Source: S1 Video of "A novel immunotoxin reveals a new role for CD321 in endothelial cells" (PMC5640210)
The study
The authors screen rat monoclonal antibodies raised against mouse endothelial cells for ones that can carry a toxin into cells. The antibody is pre-mixed with DT3C, a recombinant diphtheria toxin that lacks its receptor-binding domain and instead binds antibody; it should act only if the antibody-toxin complex is taken up by the cell. The antibody under test is called 90G4.

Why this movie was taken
It is the isotype control condition (non-specific rat IgG2a,κ antibody with DT3C, 100 ng per well), to be compared with a matching 90G4 movie. SVEC4-10 mouse endothelial cells were seeded in a 96-well plate; according to the text, the immunotoxin was added together with the cells. Single panel, phase contrast (IncuCyte), no fluorescent marker, 21% oxygen, 5% CO2. One image every 3 h; the printed clock runs from day 0, 0:00 to day 4, 0:00. It is unclear how long after seeding the clock starts. Field 1.58 x 1.19 mm; scale bar 300 µm.

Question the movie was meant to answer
How do cell number, shape, coverage of the surface and survival change over time in this control condition?

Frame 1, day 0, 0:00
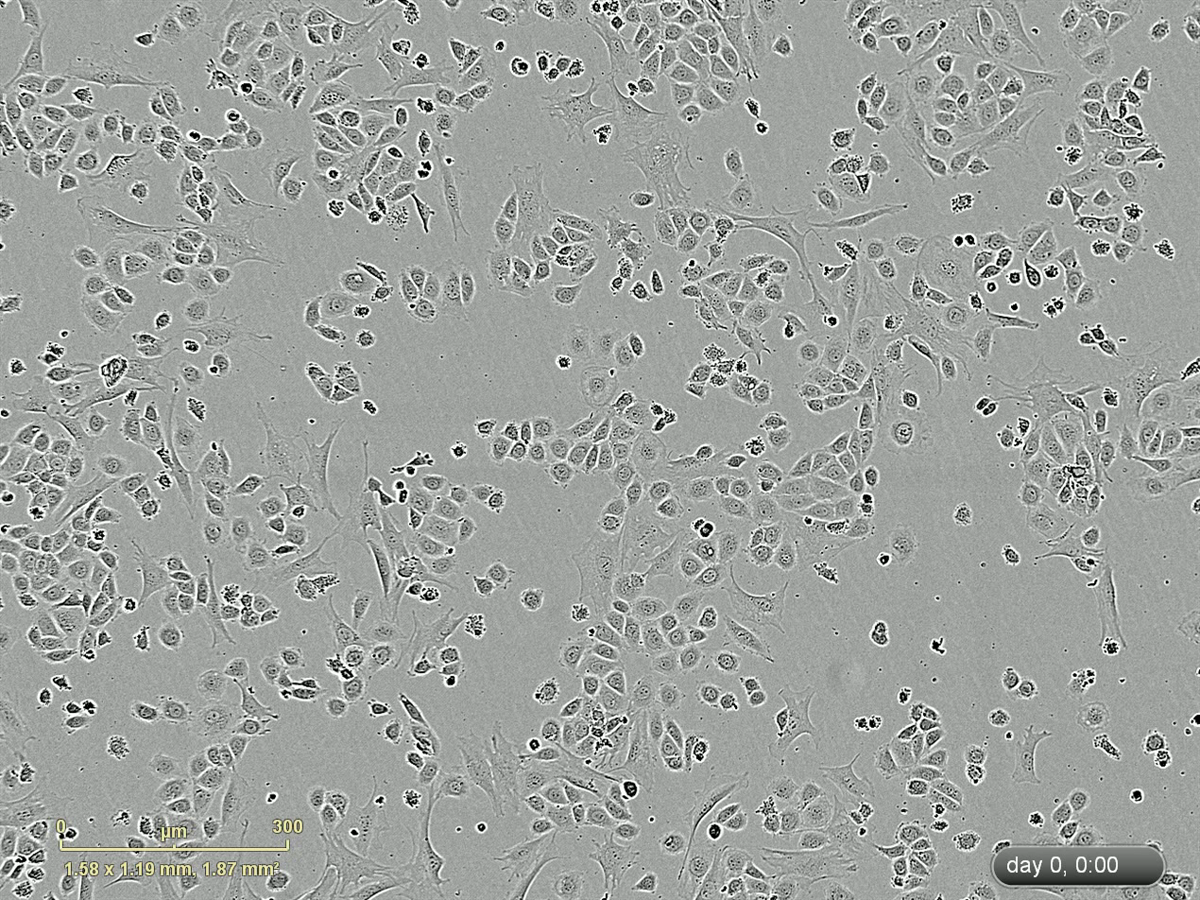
SVEC4-10 cells are SV40-immortalised mouse endothelial cells that attach, spread and divide until they normally form a continuous sheet. DT3C keeps the diphtheria toxin's catalytic and translocation domains, but its receptor-binding domain is replaced by an IgG-binding one. From work on diphtheria toxin, once a complex is internalised, endosomal acidification lets the catalytic domain cross into the cytosol, where it inactivates elongation factor 2, stops protein synthesis and eventually kills the cell. The isotype IgG should offer no specific route in, so this well tests whether the cells grow despite the toxin and any non-specific uptake, such as fluid-phase endocytosis.

The culture is now subconfluent and largely adherent. Many cells have flattened enough to show nuclei and nucleoli, and they sit in compact, cobblestone-like islands separated by wide bare substrate. Among them lie much larger, thin or spindle-shaped cells with long, ragged protrusions, so the population is heterogeneous in spreading. This much spreading suggests that attachment began some time before the clock started, probably hours. Numerous small, dense cells with knobbly outlines remain, singly or in clumps; they could be late spreaders, loosely attached cells, or cells damaged by plating or already dying. One frame cannot separate these, nor show whether the toxin contributes.

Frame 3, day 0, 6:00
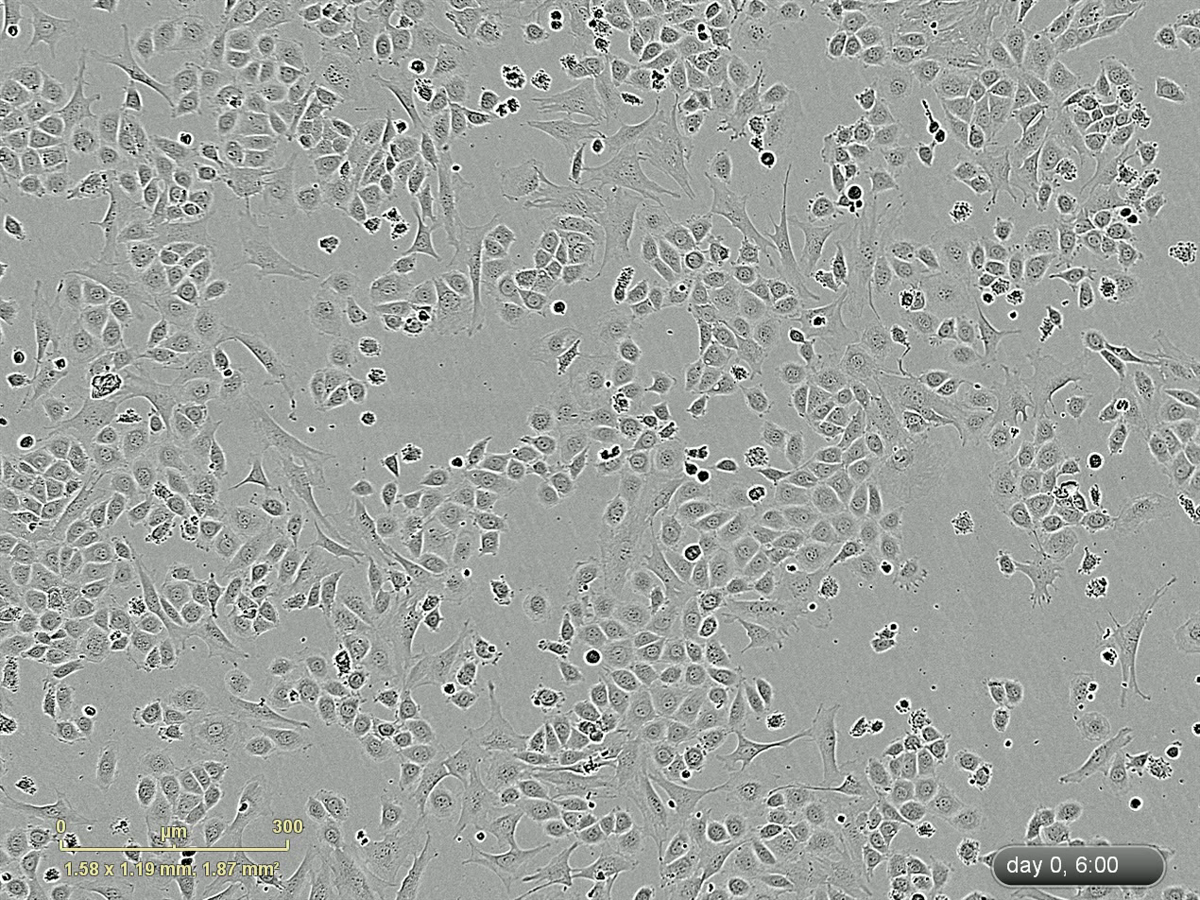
The endothelial cells are still consolidating their attachment: they flatten further, move and join neighbouring islands, so the sheet covers more of the well. Epithelioid cells in the central and left-hand islands now abut along more of their borders, with nucleoli easier to see, and bare gaps between some islands have narrowed. Actin-driven lamellipodia probably power this; one large cell at an island edge keeps a very broad, thin skirt, while the spindle-shaped cells change outline and position within 3 h.

Some of the small knobbly cells have probably spread and joined islands, which would fit late spreaders, but identities are hard to follow at this interval. Others lag: one isolated granular cell in the right-hand bare area stays compact in nearly the same place throughout, yet a central nucleus and short, knobbly protrusions can be made out, so it could be a slow spreader as easily as a damaged cell. A few smooth, round cells could be in mitosis or dying, so spreading, migration and division cannot be apportioned.

There is no general retraction, but toxin-induced death can lag behind uptake by many hours, so it is too early to call the complex harmless.

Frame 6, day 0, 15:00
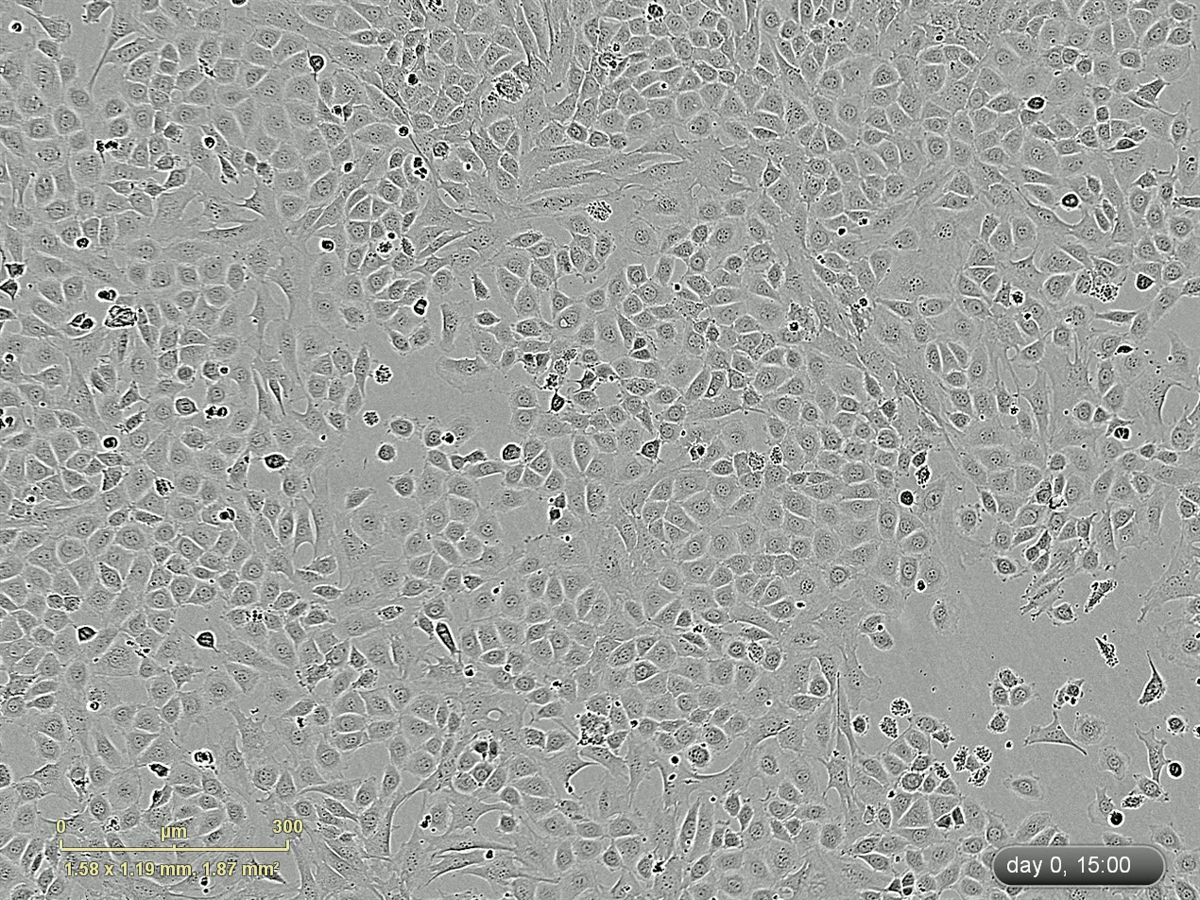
The endothelial cells are now building a nearly continuous monolayer. Over 9 h the islands merge, polygonal cells share borders across most of the field, and only a wedge left of centre and a larger patch at lower right stay bare. Flattened, nucleolated cells have clearly increased, so spreading and migration alone are unlikely to explain the coverage. Division probably contributes: scattered smooth, round cells look mitotic, including one seen at 12:00 with thin processes like retraction fibres, though no complete division is resolved at 3 h sampling. Spindle-shaped cells now run in aligned streams between cobblestone patches, presumably guided by crowding and contact.

Late spreading is now visible in a single cell: the isolated granular cell noted earlier flattens by 12:00 to show a nucleus with nucleoli, and by 15:00 it lies among neighbours at the sheet's edge. At least some knobbly cells were therefore slow to attach rather than dying.

Expansion on this scale requires protein synthesis, so elongation factor 2 probably remains active in most cells. Other granular or fragmented bodies persist, including small clumps at lower right, consistent with limited death, cause unknown.

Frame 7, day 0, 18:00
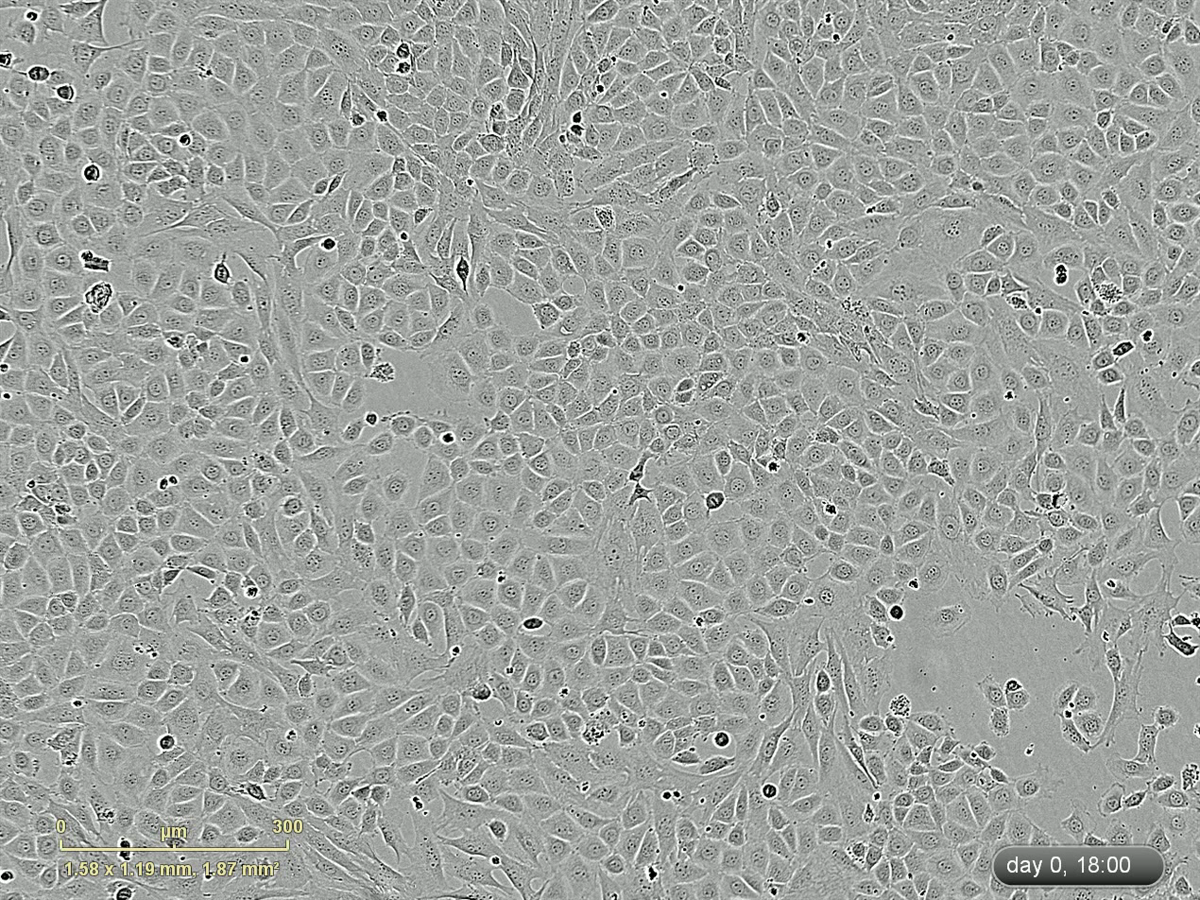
The endothelial cells are closing the remaining openings in the sheet. The wedge left of centre has shrunk to a small pocket: single cells that sat compactly in it at 15:00 have apparently flattened and joined the margin, and a broad, thin cell now lines its right side. Fewer cells across the field are compact or rounded, so spreading probably accounts for much of this gain, with division, rounding at mitosis and detachment hard to separate at 3 h spacing. The lower-right patch fills more slowly, with scattered cells there extending protrusions and linking up, perhaps because few neighbours border it.

Not every cell recovers. Of two granular bodies in the wedge, one stays granular, while a small, dense body now occupies the other's place, consistent with shrinkage and death if it is the same cell. Such losses remain scattered, and the flattened cells keep clear nucleoli and shared borders, so there is still no sign of widespread toxin action.

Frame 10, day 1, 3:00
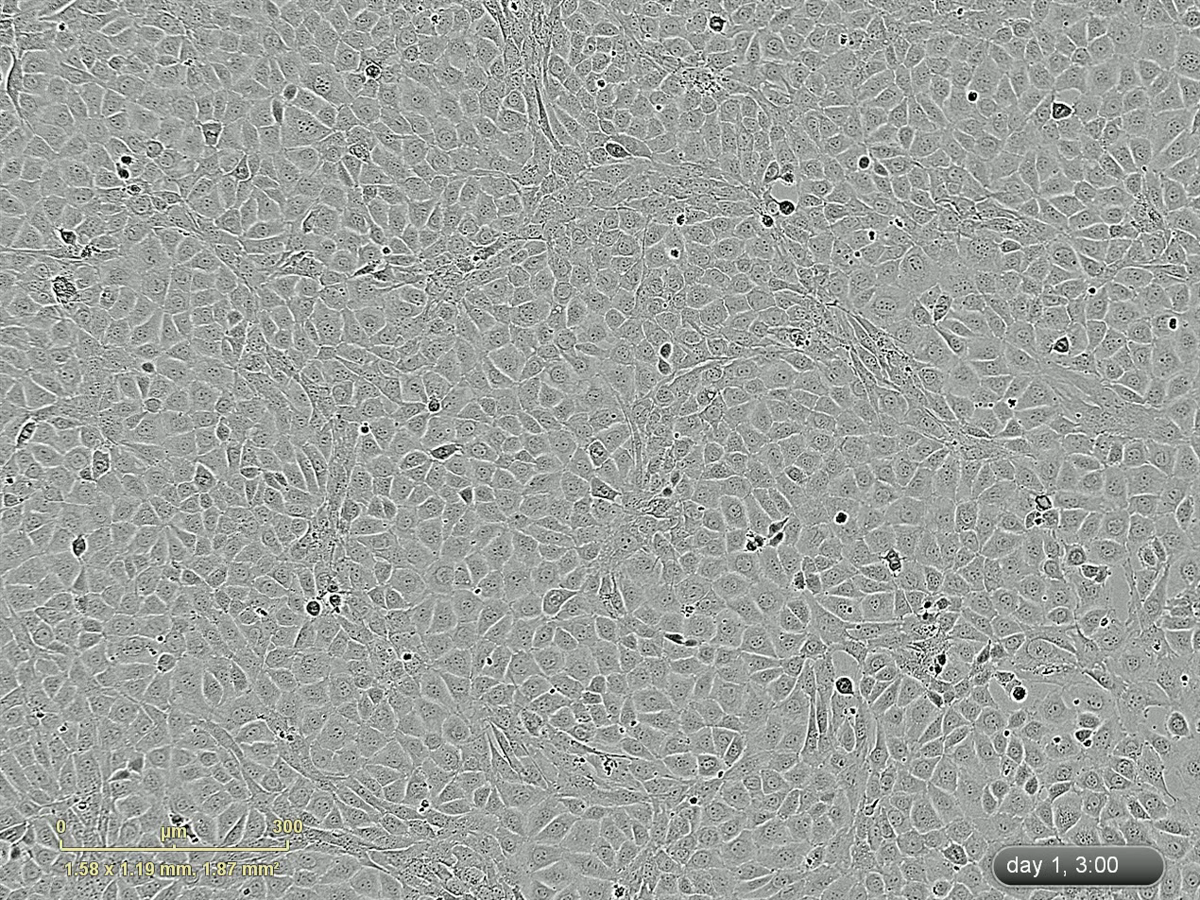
The endothelial cells have now joined into an almost complete monolayer. The left pocket and a smaller opening beside it close first: at 21:00 each is still bare over about 40 µm, and both are gone by 0:00. The lower-right opening, over 200 µm across at 18:00, shrinks most between 21:00 and 0:00, as the upper and left margins advance with ragged, lamellipodium-like edges and absorb small islands stranded in the bare area. By 3:00 only doubtful smooth areas remain near the right edge, either thin lamellae or tiny gaps. Cells elsewhere stay closely packed rather than thinning to cover this area, so division probably adds to spreading and migration.

The young sheet can also open briefly and reseal. Near the former pocket, one dark, rounded cell sits in a clear gap at 0:00, as when a cell rounds up to divide or die, and the gap is filled by 3:00.

Spindle-shaped cells are squeezed into narrow, aligned bundles between cobblestone patches, some perhaps overlapping neighbours.

Dense and granular bodies persist, including a cluster near the closed gap; some are probably dying cells or remnants, others may be mitotic. The sheet closes around them without retracting, so this far into exposure it shows no sign of widespread toxin delivery, though sublethal slowing cannot be excluded.

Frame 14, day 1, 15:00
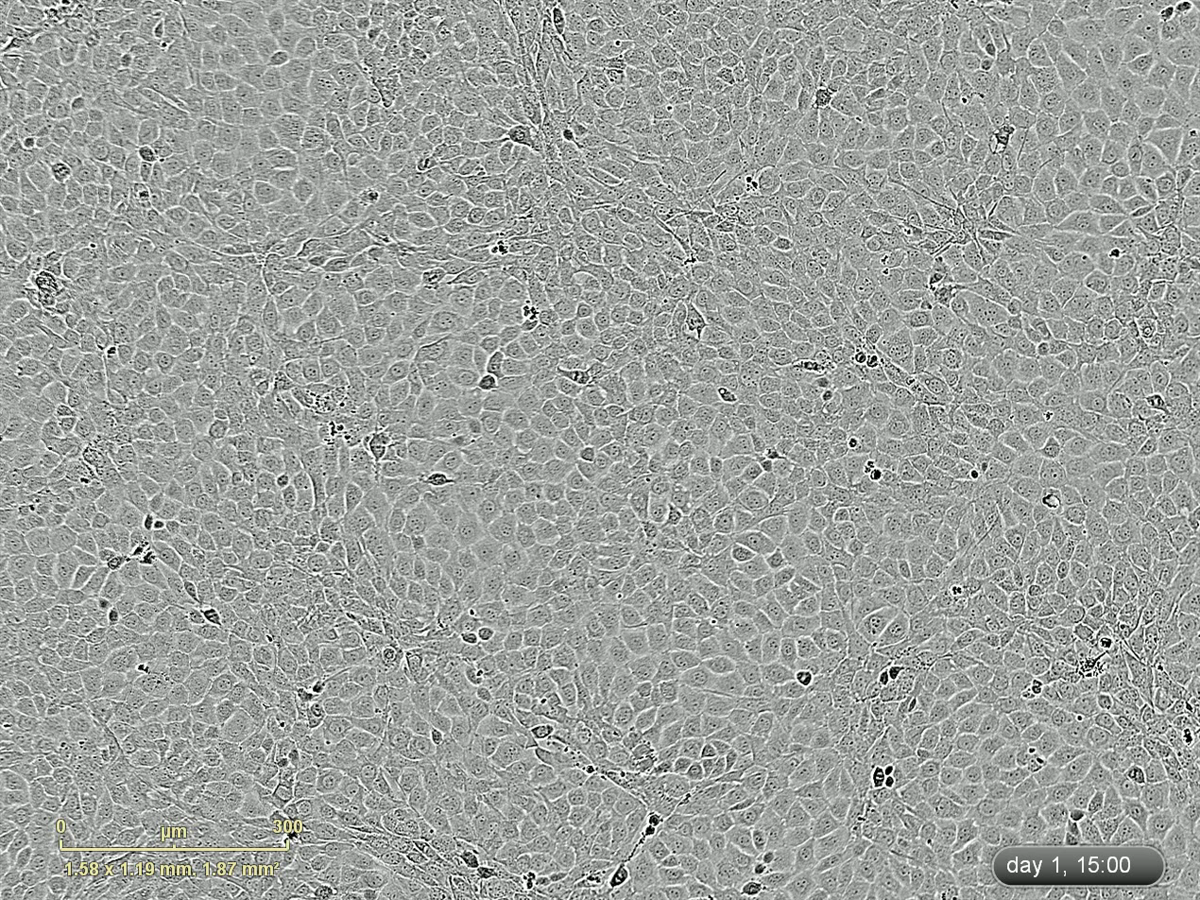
The endothelial cells have moved from covering the surface to packing it more tightly. The doubtful smooth areas near the right edge are lined with nucleated cells by 6:00; after that no opening remains, yet polygonal cells there become smaller and more crowded through 15:00. With no bare surface left to spread into, division is the likeliest source, although migration from outside the field could add cells. Normal endothelium largely stops cycling at confluence; SV40 large T antigen, which disables Rb and p53, probably weakens that brake here.

The sheet also stays mobile: the diagonal spindle-cell bundle at upper right loosens, while elongated cells gather at lower right.

Dense bodies come and go between frames, so many are probably mitotic or dying cells that detach, though some rounded pairs could be either. One ring-like body beside the former gap persists throughout, probably a remnant. Losses open no holes, so protein synthesis evidently still supports a dense, intact sheet.

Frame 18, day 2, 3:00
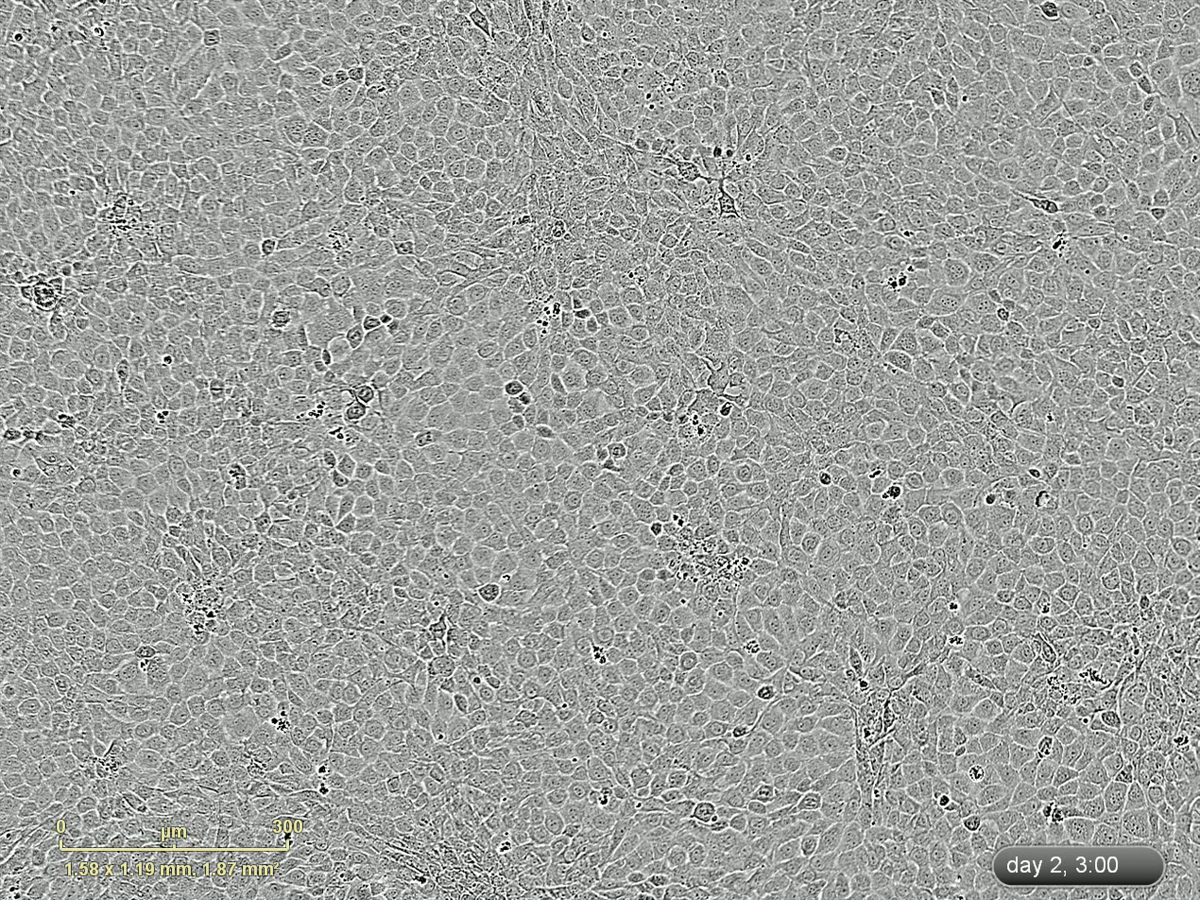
The endothelial cells keep adding to a sheet that has no free surface left. The broad polygonal cells in the centre and lower middle give way gradually to smaller, tightly apposed ones, with nucleoli still visible. Continued division best explains this, although local compaction or migration may contribute. Adjacent compact or rounded cells, such as a pair left of centre at 3:00, could be recent daughters, but no division is resolved.

Crowding also rearranges the spindle cells: the chain near the lower edge disperses, while the upper-middle bundle persists and another at lower right tightens.

Granular patches become more conspicuous. One right of centre, several cell widths across, is evident by 0:00 and remains at 3:00. These are probably apoptotic fragments, perhaps on or inside neighbours, or large vacuolated cells; phase contrast cannot distinguish them. Their cause could be crowding, nutrient depletion or slight non-specific toxin uptake. Surrounding cells stay joined and no holes open, so any losses are apparently outpaced by growth.

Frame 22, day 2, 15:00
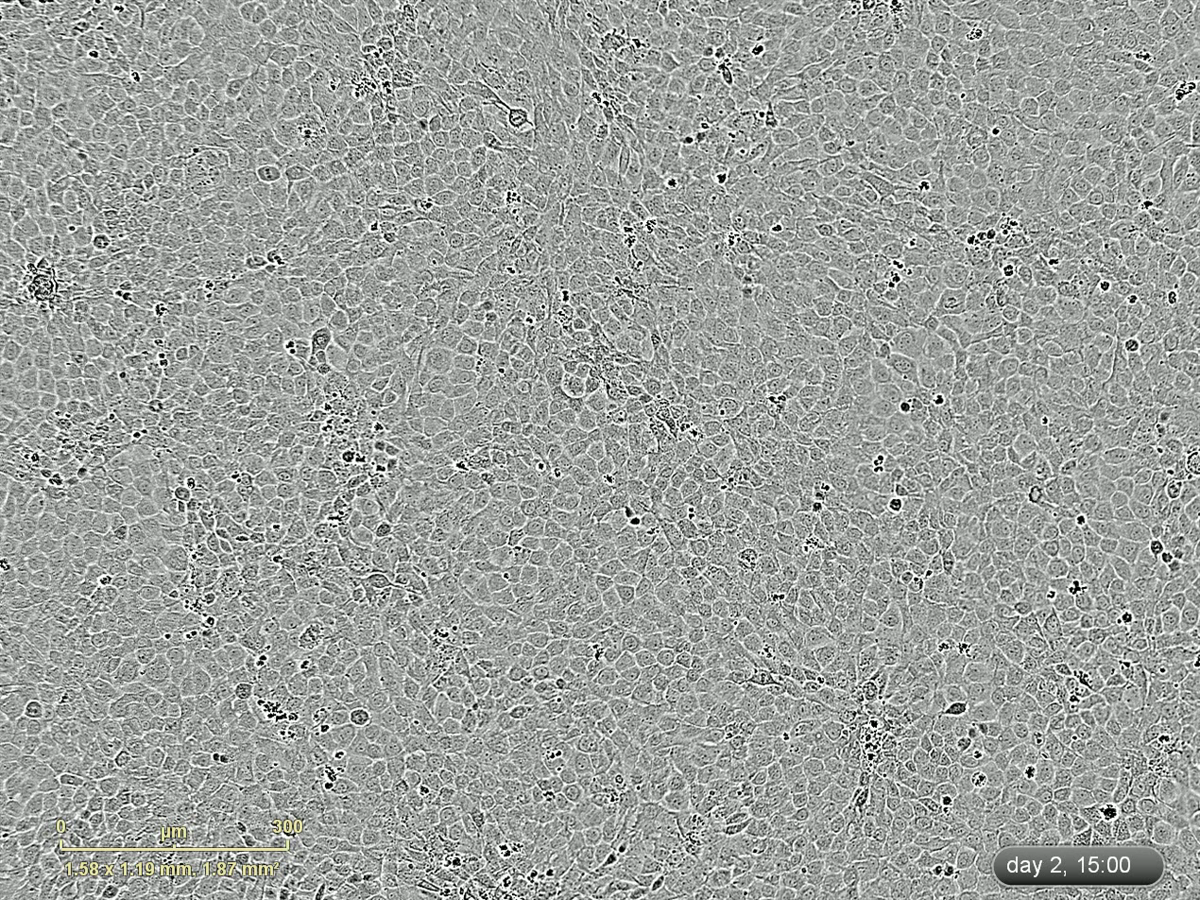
The endothelial sheet is now turning over more visibly: the living cells stay tightly joined while small dense bodies and granular clusters accumulate among or on them. The clearest build-up is left of centre, where compact cells at 3:00 give way to scattered granular debris by 12:00-15:00; some of those cells may have died, while others flattened or moved. These bodies look like apoptotic fragments, perhaps from cells extruded by crowding, with nutrient depletion or slight non-specific toxin uptake as alternatives.

Remnants have different fates. The large granular patch right of centre breaks up by about 9:00, so neighbours may have engulfed it or motion dispersed it. One knobbly body at lower right and the ring-like body hardly move over 12 h, as inert remnants would. The lower-right spindle bundle becomes finely granular at 6:00, then studded with dense droplets by 15:00, suggesting vacuolation or trapped debris.

Further packing is slight, so net growth may be slowing. No holes open, so death remains local and replaced or covered by neighbours.

